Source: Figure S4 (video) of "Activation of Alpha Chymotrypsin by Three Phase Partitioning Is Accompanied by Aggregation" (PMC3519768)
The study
The authors subject the purified protease alpha chymotrypsin to three phase partitioning (TPP), in which protein is precipitated as a layer between water and t-butanol in the presence of ammonium sulphate. They redissolve and dialyse the precipitate, then examine the enzyme's activity, structure and particle size by several methods.

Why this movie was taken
It is one of four nanoparticle tracking analysis (NTA) videos, comparing untreated enzyme with enzyme treated at 55, 65 or 75% ammonium sulphate saturation; this one is 65%. There are no cells and no fluorescent label is described. The solution, passed through a 0.22 µm filter, was viewed in a NanoSight LM10 chamber at 25°C. Particles are too small to image directly and are tracked as light-scattering centres in Brownian motion; the amplitude of their motion is used to estimate size. Single panel, greyscale, 640 by 480 pixels, with no printed clock or scale bar. The methods state samples were measured for 10 s; frame interval and scale are not given.

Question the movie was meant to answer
How do the scattering particles in this preparation move, and what does their motion indicate about particle size compared with the other preparations?

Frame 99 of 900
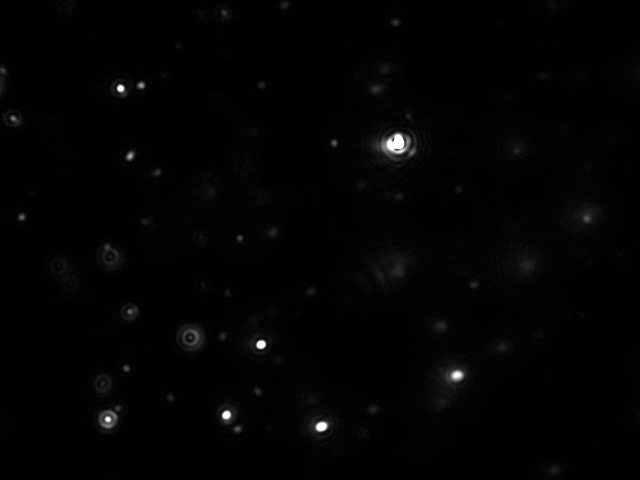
The particles visible here are probably assemblies of alpha chymotrypsin, because a single molecule of this roughly 25 kDa protease is only about 4–5 nm across and scatters far too little light to be seen alone. In solution, the folded enzyme normally exists as monomers and small, reversible oligomers, with a catalytic serine–histidine–aspartate site that cuts beside aromatic residues. In TPP, sulphate competes for hydration water while t-butanol associates with the protein, driving it out of solution; redissolving and dialysing should return it to water. The experiment asks whether 65% saturation leaves behind a different particle population. Water molecules buffet each particle, and smaller ones diffuse faster, so tracked displacements report hydrodynamic size.

At this moment the preparation is dispersed but heterogeneous: several dozen separate scatterers range from barely detectable spots to a few intense ones. Scattering rises steeply with size, so this spread suggests mixed sizes, although depth and illumination also matter, and the ringed particles are simply out of focus. The brightest, lobed scatterer may be a large aggregate formed after filtration, or a contaminant. Any unassembled enzyme would be invisible between them. A single frame cannot yet show mobility or a size shift relative to the other preparations.

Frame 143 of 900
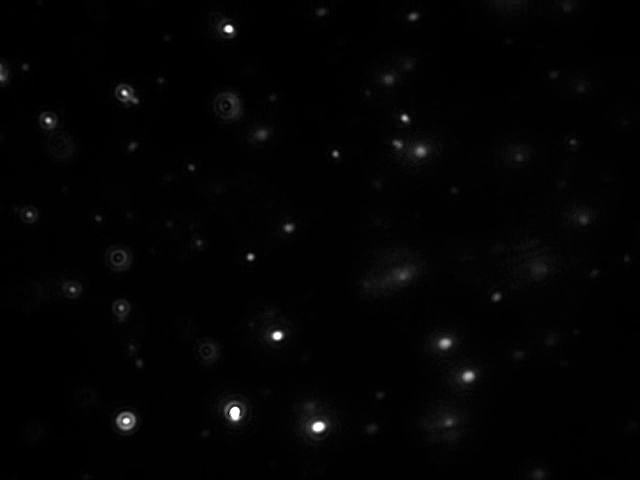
The particles are diffusing independently: neighbours shift by different amounts and in different directions, some hardly moving, as expected from Brownian motion rather than flow alone. Without a scale or frame interval, these steps cannot yet be converted into a size.

The strongest scatterer stays almost in place while its signal collapses, recovers, then falls to a faint spot beside a neighbour that has brightened. Another bright particle also dims and flares repeatedly. Rapid dimming with little displacement suggests irregular aggregates tumbling and presenting different faces to the laser, although movement in depth could contribute. It also weakens my earlier use of brightness as a clue to size: one particle can span much of that range, so displacement is the better measure.

Two scatterers drew close and stayed adjacent, with the fainter one changing sides. They may have associated, but could equally be passing at different depths. The population otherwise remains dispersed, with no general clumping.

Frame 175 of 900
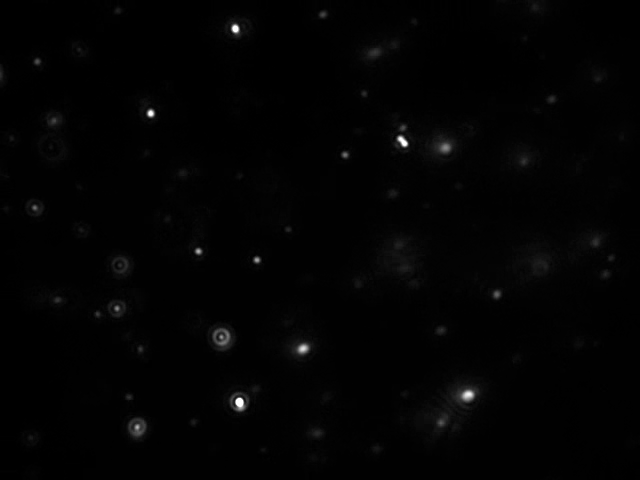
The particles keep diffusing independently, with no general clumping. Most of those I can follow also edge the same way, so a weak shared drift probably rides on the Brownian motion and must be subtracted before their displacements report size.

Tumbling of irregular assemblies gains support. One ringed particle stays dim, then brightens severalfold while its ring size changes little, which argues against a depth change as the main cause. Others flare and fade on different schedules, so the whole laser beam is not fluctuating. Fringes between bright neighbours show that their scattered light interferes, another possible source of flicker.

A touching pair separates, remains close and exchanges brightness as the ringed member fades, giving no sign of fusion. The strongest scatterer, which has wandered far less than its neighbours since the first view, ends resolved into two close lobes, so it may be two linked bodies or two overlapping particles. None of this reveals whether TPP at 65% saturation shifted particle size.

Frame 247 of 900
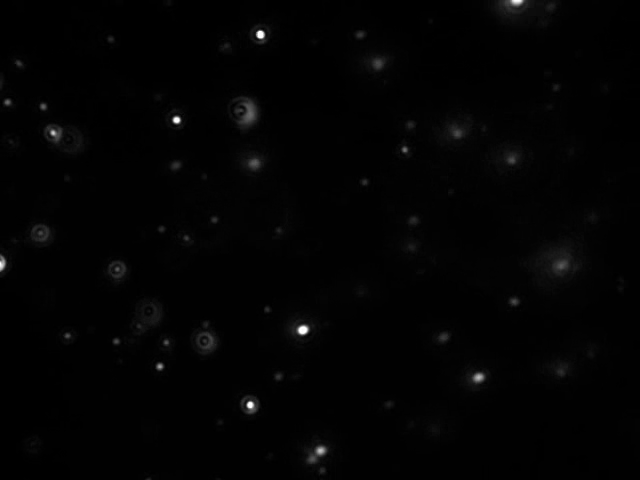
The preparation stays dispersed and keeps diffusing, and the flicker now looks like a property of individual particles, not of particles arriving or leaving. One dim scatterer near the lower edge flares severalfold, stays bright for several sampled views and fades almost in place. The broad ringed particle that seems newly arrived also flashes and fades at a fixed position with similar ring size.

The strongest scatterer stays resolved as two close units for several more frames while their axis turns, closes to one compact spot, flares again with an elongated outline, then collapses to a faint spot without moving away. A linked pair turning in depth could do all of this, though overlap of two neighbours is not yet excluded. Tumbling is harder to invoke for small bodies, because assemblies of 100–200 nm should rotate within milliseconds. Flares that really last many frames would imply larger aggregates, probably formed after filtration, or interference between overlapping images.

Two upper particles move one way while the central ringed one moves the opposite way. Such opposed steps are expected of Brownian particles and do not exclude the weak shared drift. A faint particle nearby travels much farther than that ringed one, consistent with mixed sizes, though one path cannot establish it.

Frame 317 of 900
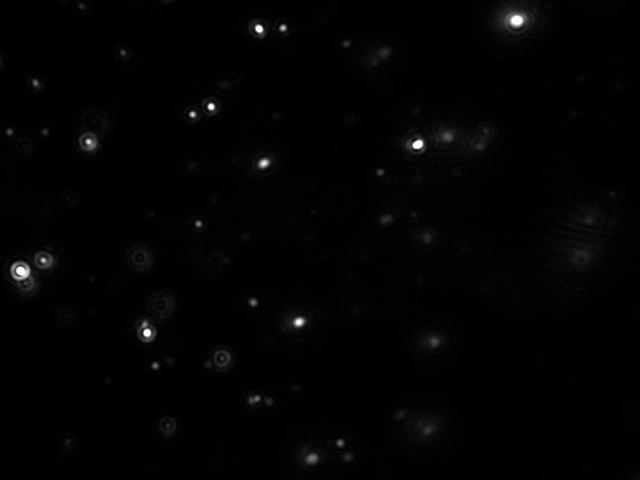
The particles are still diffusing without general clumping, and this interval separates movement in depth from flicker. One ringed particle to the left of centre dims while its rings steadily widen, so Brownian motion is probably carrying it out of the focal plane. Others flash with little displacement. The strongest scatterer, right of centre, flares, collapses and flares again, then resolves once more as a doublet with about the same spacing as when it last opened. Two independent neighbours should have wandered apart by now, so a linked two-part aggregate turning is the better explanation, with interference between its units adding to the flicker.

A bright upper-left scatterer and its dimmer companion overlap, then part clearly, arguing against irreversible fusion. A lower bright spot gives way to three weak neighbours, either a loose cluster separating or particles that the glare had hidden.

Particles followed continuously can flip brightness within a couple of frames, yet they keep some of it over about ten. That is slow for bodies of 100–200 nm, so larger aggregates, interference or depth remain the likelier sources. Apparent aggregation needs continuous tracking, and whether 65% saturation shifted particle size remains open.

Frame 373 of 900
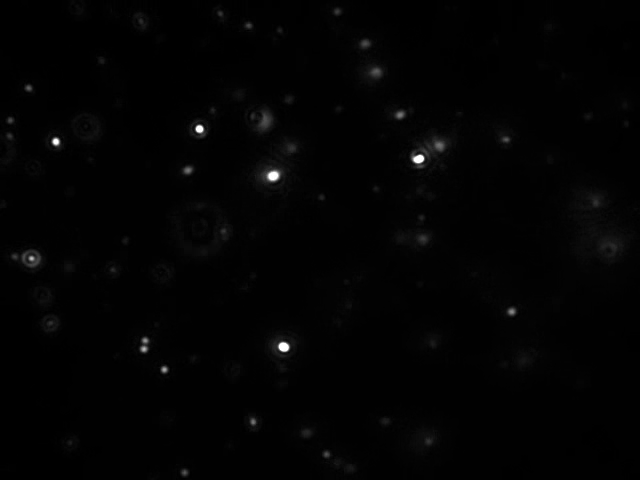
The assemblies stay dispersed and keep diffusing, and this interval shows no steady common flow. Across the middle, the central scatterer ends to the right while the strong one below it ends to the left, and other neighbours scatter both ways by similar amounts. The average shift is small beside these random steps, so the earlier weak rightward drift has paused or slightly reversed. Drift this slow would add little to the frame-to-frame displacements from which size is read.

Flicker now separates the particles by type. The strong scatterer below centre remains bright throughout while moving farther than several others, as might a compact assembly that scatters similarly in every orientation. The central one dims and recovers repeatedly, and the one at upper right fades. Right of centre, the doublet opens clearly, nearly vanishes and returns as a compact spot in about the same place. That reversibility favours tumbling of a multi-part aggregate or interference between its units over new aggregation. The size comparison remains open.

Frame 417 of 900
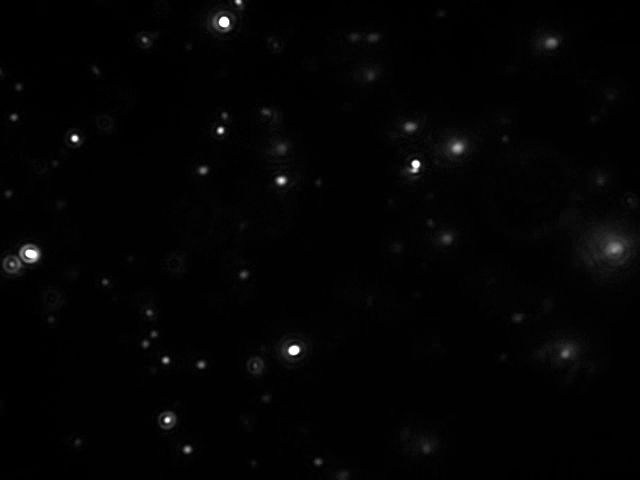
The scatterer right of centre behaves like two units that remain together. Its axis stays about a third of the way from level toward upright for most of the interval, swings steeper and back once, then turns to nearly upright in the last dozen frames, while the spacing changes little and the brighter end changes. That spacing matches the earlier openings, and the pair diffuses only about a quarter as fast as a typical particle. A linked doublet rotating is therefore much more likely than two independent neighbours, which would have wandered apart. Because its units can be resolved optically, it would probably be too large for the 0.22 µm filter, suggesting association after filtration or a contaminant. It would not represent the typical particle.

Encounters elsewhere look reversible: the left-edge pair overlaps, then reappears as two separate ringed particles, and the lower-left pair merges optically before separating again. Bright particles near the top flash at sites already occupied by dim ones, so they are not new arrivals.

Most traceable particles edge rightward by unequal amounts, so a weak shared drift probably rides on the diffusion again. The size comparison still requires tracks from all four preparations.

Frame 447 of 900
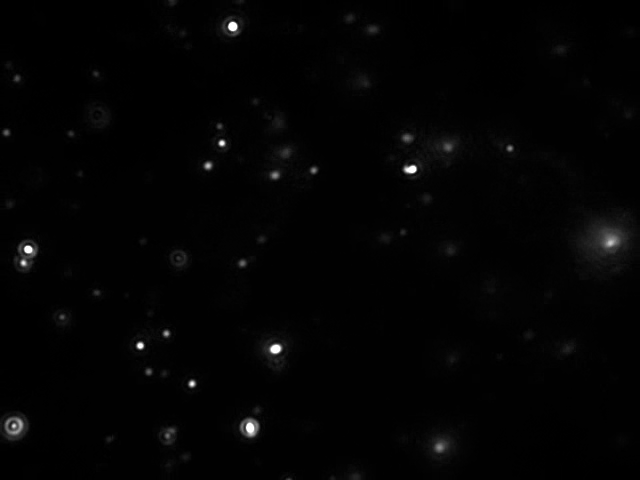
The resolvable doublet right of centre keeps turning as a unit: its axis swings from nearly upright to nearly level, tilts partway back, then returns, while its two units stay close together. That irregular, reversing turn suits rotational Brownian motion and supports a linked assembly, probably too large to be typical of filtered enzyme. The upper pair left of centre is a useful contrast: its members circle past each other while their separation roughly doubles from its minimum, so they look like independent neighbours. The left-edge pair likewise overlaps, then separates.

One bright ringed particle enters at the lower left edge and moves inward, a real arrival. By contrast, the bright particle beside the lower centre flashes where a dim one already lay.

The top scatterer shifts right while the strong one below centre shifts left. Over so few frames, random steps far exceed the weak drift, so opposite displacements are expected of independent Brownian particles and do not show that the drift changed direction. The size comparison remains open.

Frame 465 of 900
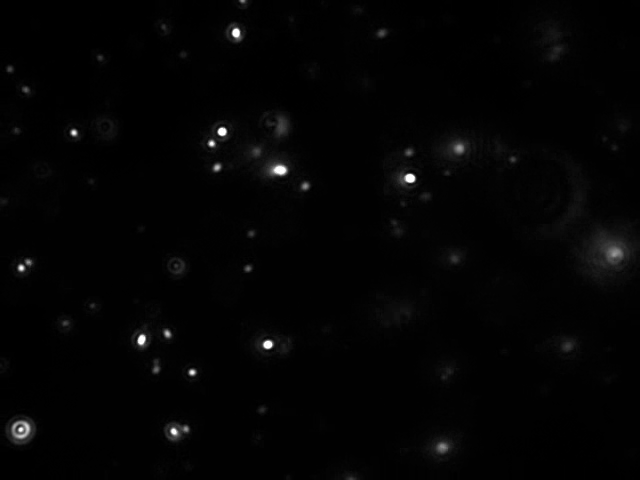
The population is still dispersed and diffusing, and individual paths now reverse readily: the strong scatterer below centre edges right and then back left past its start, while the ringed arrival at lower left drifts back toward the edge before stepping inward. The inward motion I described was therefore not steady. Such reversals suit Brownian motion, though some common drift may remain.

The doublet right of centre turns only partway, keeps its spacing, then closes into a single intense spot. A linked pair turning end-on could do this, but so could optical overlap. A faint lower-left pair swings from level to upright as its spacing roughly halves, so it could be two neighbours converging or a doublet tilting in depth.

The top scatterer nearly vanishes and returns without moving far, and the lower-centre flash collapses to a persistent dim particle. Farther left, a broad ring briefly separates from a compact spot, showing that particles at different depths can overlap and mimic association. None of this shows new, lasting aggregation.

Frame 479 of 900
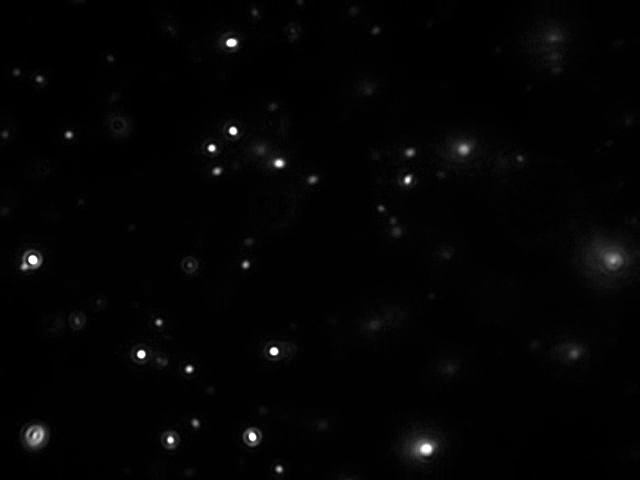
The particles stay dispersed and diffusing, and loose pairs keep coming apart. The lower-centre pair more than doubles its spacing, and the upper pair left of centre widens again, so both look like independent neighbours. The doublet right of centre reopens into two units after closing, then closes again. That suits a linked pair turning partly end-on.

Several ringed, defocused particles on the left move right by similar amounts, while sharper neighbours barely move or go the other way. Chance steps of this size are common over so few frames, so a flow that differs with depth is not established. The weak rightward drift remains small beside the random motion.

The ringed particle at lower left resumes its inward course, and its round rings become oval with a split centre, suggesting an irregular aggregate turning or a second scatterer overlapping it. One member of the left-edge pair flares strongly and remains bright, while the lower-centre dim particle flashes twice in place. None of this shows lasting aggregation.

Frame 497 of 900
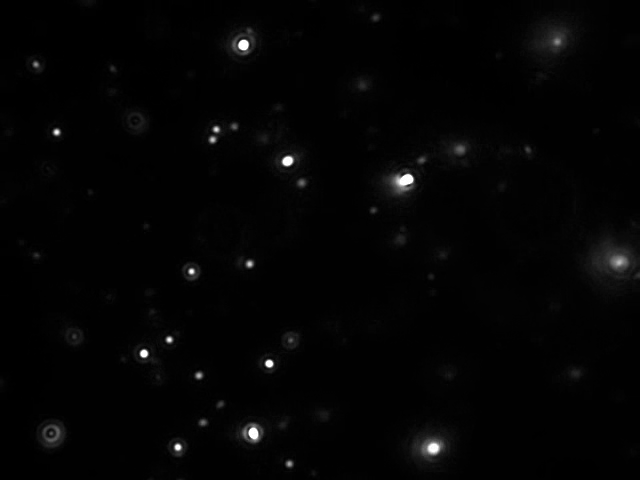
The particles keep diffusing without lasting association, and close encounters again come apart. In the upper group left of centre, the lowest of three climbs to its neighbour, merges with it optically, then separates again. Near lower centre, a ringed particle pulls clear of the bright spot it had overlapped.

The doublet right of centre nearly vanishes between two intense flares, with its tilt much the same in both. Its scattering therefore does not follow in-plane angle alone; tilting in depth or interference between its units could explain the swings. The scatterer left of it briefly opens into two and closes again, so it too may be composite or overlapped.

At lower left, the oval rings become round and dimmer as the particle moves inward, which suits an irregular aggregate turning. The left-edge flare I said remained bright repeatedly collapses, and is faint now. Sharp and ringed particles at lower left mostly shift right together, whatever their focus, as a weak drift shared across the field would produce.

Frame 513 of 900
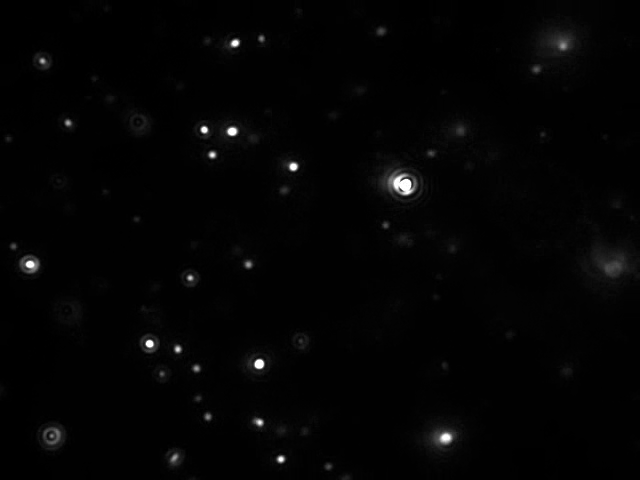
The particles keep diffusing and flickering, and the upper trio left of centre now supports independent neighbours rather than an assembly: its members crowd together, swap arrangement, then spread until their spacings are more than twice what the closest two had at the start. The strong scatterer below centre shifts left while the ringed particle beside it shifts right. Such opposite steps between close neighbours fit Brownian motion better than a shared current, although weak drift may remain.

The doublet right of centre collapses to a small spot, then flares as a nearly round ringed body without resolving into two units. A linked pair turning partly end-on still fits, but overlap and interference remain possible. At the bottom, another bright scatterer broadens into two lobes, then dims and stays elongated, so it may also be composite.

A dim member of the left-edge pair brightens almost in place, so it is not a new particle. The population shows no lasting aggregation, and the size comparison remains open.

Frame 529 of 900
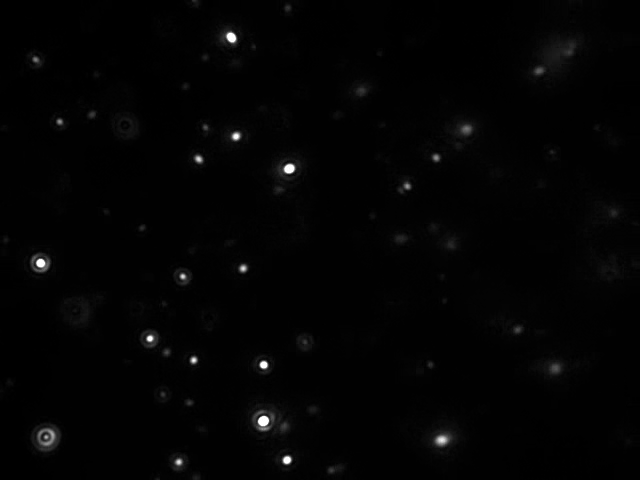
The assemblies keep diffusing without new lasting association. The doublet right of centre emerges from its round flare as two touching units, then both fade together while their spacing and tilt barely change. The earlier round body had a bright crescent on one side, so its glare probably hid the second unit; I no longer need an end-on turn to explain it. Joint fading at fixed spacing again favours a linked pair, whose scattered light may interfere differently as it tilts slightly.

The scatterer to its left also looks composite: whenever it dims it becomes elongated, and along different axes, as an irregular aggregate turning might.

The upper trio spreads further, supporting independent neighbours. Three particles at upper left step left while the bright left-edge one steps right, steps small enough for chance to produce. The lower-left ringed particle reverses outward again. Particle size relative to the other preparations is still unresolved.

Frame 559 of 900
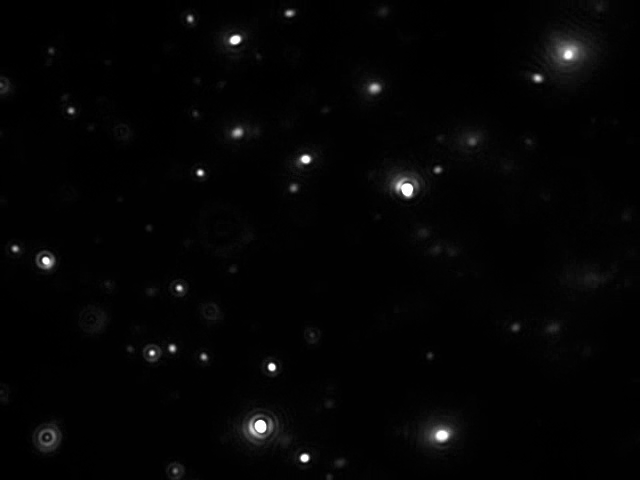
The assemblies keep diffusing with reversible encounters. The doublet right of centre nearly vanishes, remains as a faint streak with its earlier tilt, then returns in place as two lobes before glare rounds it. Keeping that orientation through such a large swing again supports a linked pair whose scattered light interferes, although glare now hides whether it turned at the end.

The central scatterer needs a correction: I said it elongates whenever it dims, but here it is compact when dim and elongated when bright. It may still be an irregular aggregate, but its shape does not follow its brightness. Its faint companion draws closer, then ends farther away than it began, so the two look independent.

The particle near the bottom centre ends well to the right while the stronger scatterer just above it makes a small net leftward shift. Different sizes could explain the unequal steps, but one interval cannot show it. The upper-right scatterer brightens at an occupied site, so it is not new aggregation.

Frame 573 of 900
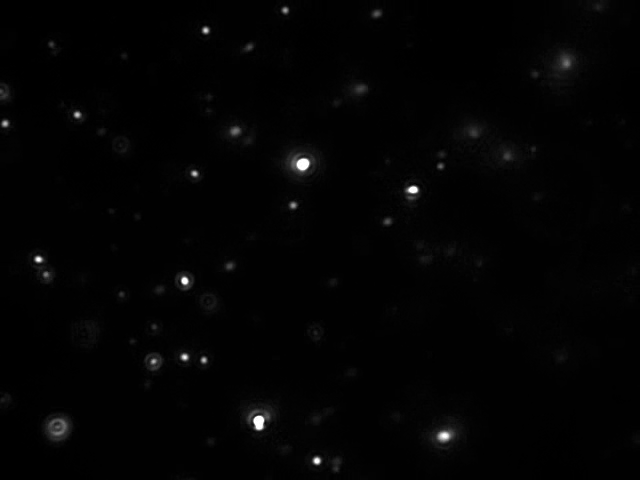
The assemblies keep diffusing and flickering, and two bright scatterers show internal structure without any sign of new aggregation. The doublet right of centre collapses to a faint, nearly upright two-lobed body, flares again, then briefly lies almost level before shrinking to a compact spot. A linked pair could have turned about a quarter turn, but the flare hides its orientation in between. The strong scatterer near the lower edge also opens into two lobes as it dims and ends with a near-upright doublet, from its own structure or from a neighbour emerging from its glare. It is not the steady, compact scatterer I described earlier below centre: that one lies just above it and now fades from view with little displacement. Particle counts therefore depend on flicker, and even a steady scatterer can vanish.

The left-edge pair roughly halves its spacing and reverses which member is brighter. They may be approaching only in projection, as their earlier separations suggest. By contrast, the central scatterer flares almost in place while its companion moves farther away, supporting independence.

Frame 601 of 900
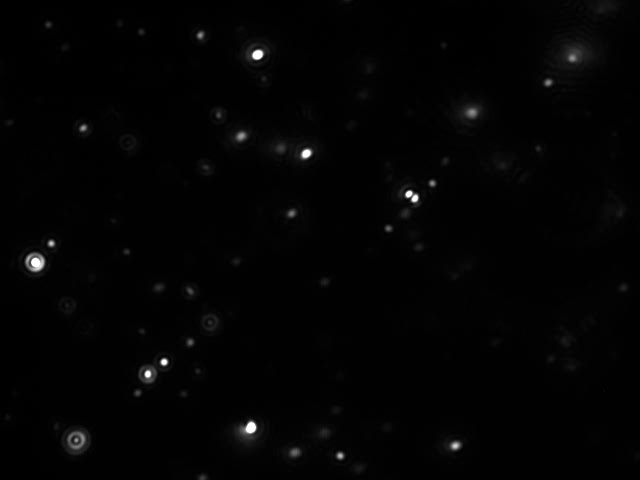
The assemblies keep diffusing, and the left-edge pair settles its last approach: the two overlap, briefly show as level lobes, then part to a wider spacing than before. That was a reversible encounter, probably at different depths, not aggregation. At lower left, a sharp particle moves about a third closer to its ringed neighbour, then lingers beside it without the cores merging; chance proximity explains this as well as weak association.

The doublet right of centre behaves differently. Its units resolve while nearly level, then tilt to a clear diagonal, with small reversals on the way and little change in spacing, again favouring a linked pair rotating. The strong scatterer near the lower edge loses the upright doublet I described, flares and becomes mostly compact, so its two-part structure is less secure.

Near the top, a dim elongated particle flares almost in place and stays bright in every later view, while one left of centre fades near its site. Brightness at any one moment therefore remains a poor guide to size or number, and the size comparison stays open.

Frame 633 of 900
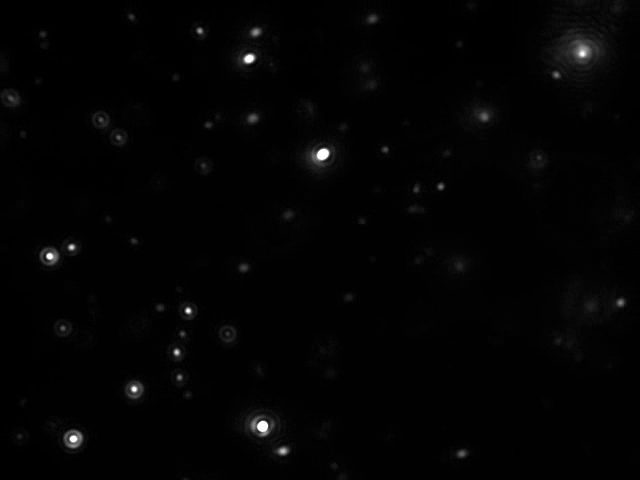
The assemblies keep diffusing, and at lower left a suspected association comes undone: the sharp particle that had lingered beside its ringed neighbour moves away until their spacing nearly triples, so chance proximity explains the approach. Meanwhile a fainter particle passes around the ringed one, touches its rings, overlaps the core and is no longer resolved. It may have stuck, but overlap at different depths is equally possible. Small scatterers nearby fall into a rough line yet stay apart, so they are not a chain.

The strong scatterer near the lower edge is elongated in several successive views, bright and dim, before rounding under glare, so it may be irregular. The doublet turns from its diagonal through level and past the opposite diagonal to nearly upright, well over a quarter turn, with its two units still at the same spacing. It then nearly vanishes, flares once more and fades again in place.

The left-edge ringed particle collapses and flares repeatedly at similar ring size, whereas the lower-left one sharpens as its rings narrow, probably diffusing toward focus. The left-edge pair and the central scatterer shift right while the top one goes left, within the spread expected of Brownian steps. Size relative to the other preparations remains unresolved.

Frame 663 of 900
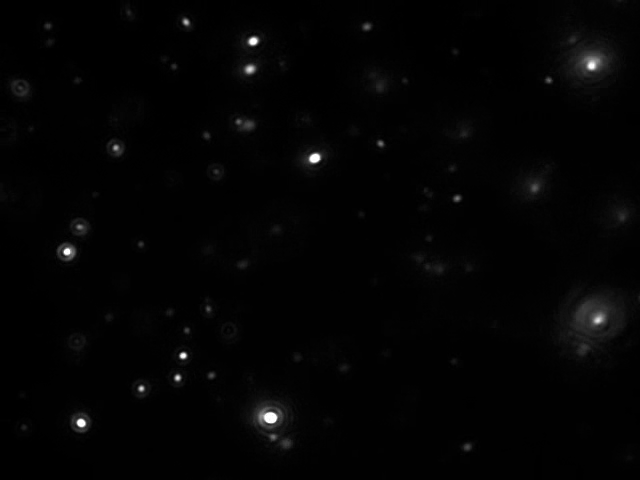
The assemblies remain dispersed, and the possible sticking event at lower left is probably resolved: a ringed body opens into two cores, which move apart as a sharp particle and a ringed one. Unless these are different particles, the earlier merger was overlap at different depths, not association. The ringed member then fades beyond detection, so the single spot left at the end does not indicate fusion. Both the left-edge pair and the bright upper pair draw closer and part again while their cores stay resolved.

The strong scatterer near the lower edge is elongated along several different axes, collapses to a small compact spot, then flares and ends nearly level. The changing axis supports an irregular aggregate turning, though glare also shapes its outline. At lower right, a broad defocused body brightens where a faint one already lay, so it is not a new arrival.

Left-hand particles end farther right on average, as under the weak shared drift, while central ones scatter both ways with no net direction. Random steps still dominate, so the differences between regions need no uneven flow. The size comparison stays open.

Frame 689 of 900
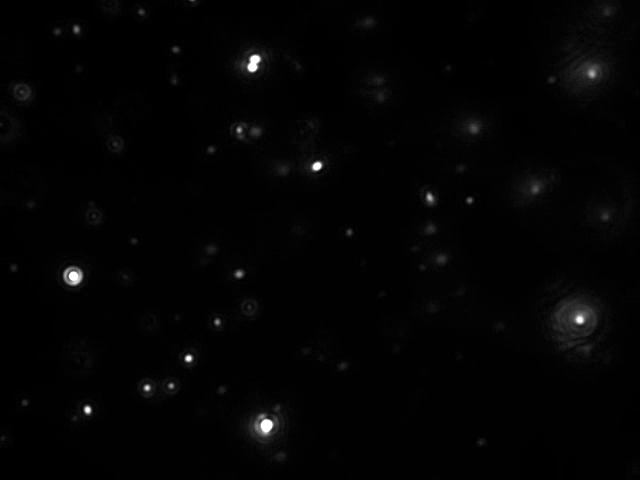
The assemblies keep diffusing, and two close pairs now take opposite courses. The bright upper pair draws steadily together until its cores nearly touch, at about a third of their starting distance. They could be binding or passing at different depths; because this pair parted before, contact alone is not association. The left-edge pair more than doubles its spacing, again supporting independent neighbours, while its brighter member collapses and flares repeatedly.

At lower left, one particle leaves the neighbour above it and approaches another, but all three cores stay resolved. As it moves, it dims and its ring becomes more obvious, probably because it is diffusing out of focus. The strong scatterer near the lower edge collapses to a compact spot, flares, tilts diagonally, then rounds with a lobe, still consistent with an irregular aggregate turning. Right of centre, the doublet, faint for most of the interval, flares again as an elongated, ringed body, so it had dimmed and not dispersed.

Several left-hand particles edge right while two broad, defocused bodies on the far right move left. A few such paths cannot separate flow from chance, and without the other preparations they give no size comparison.

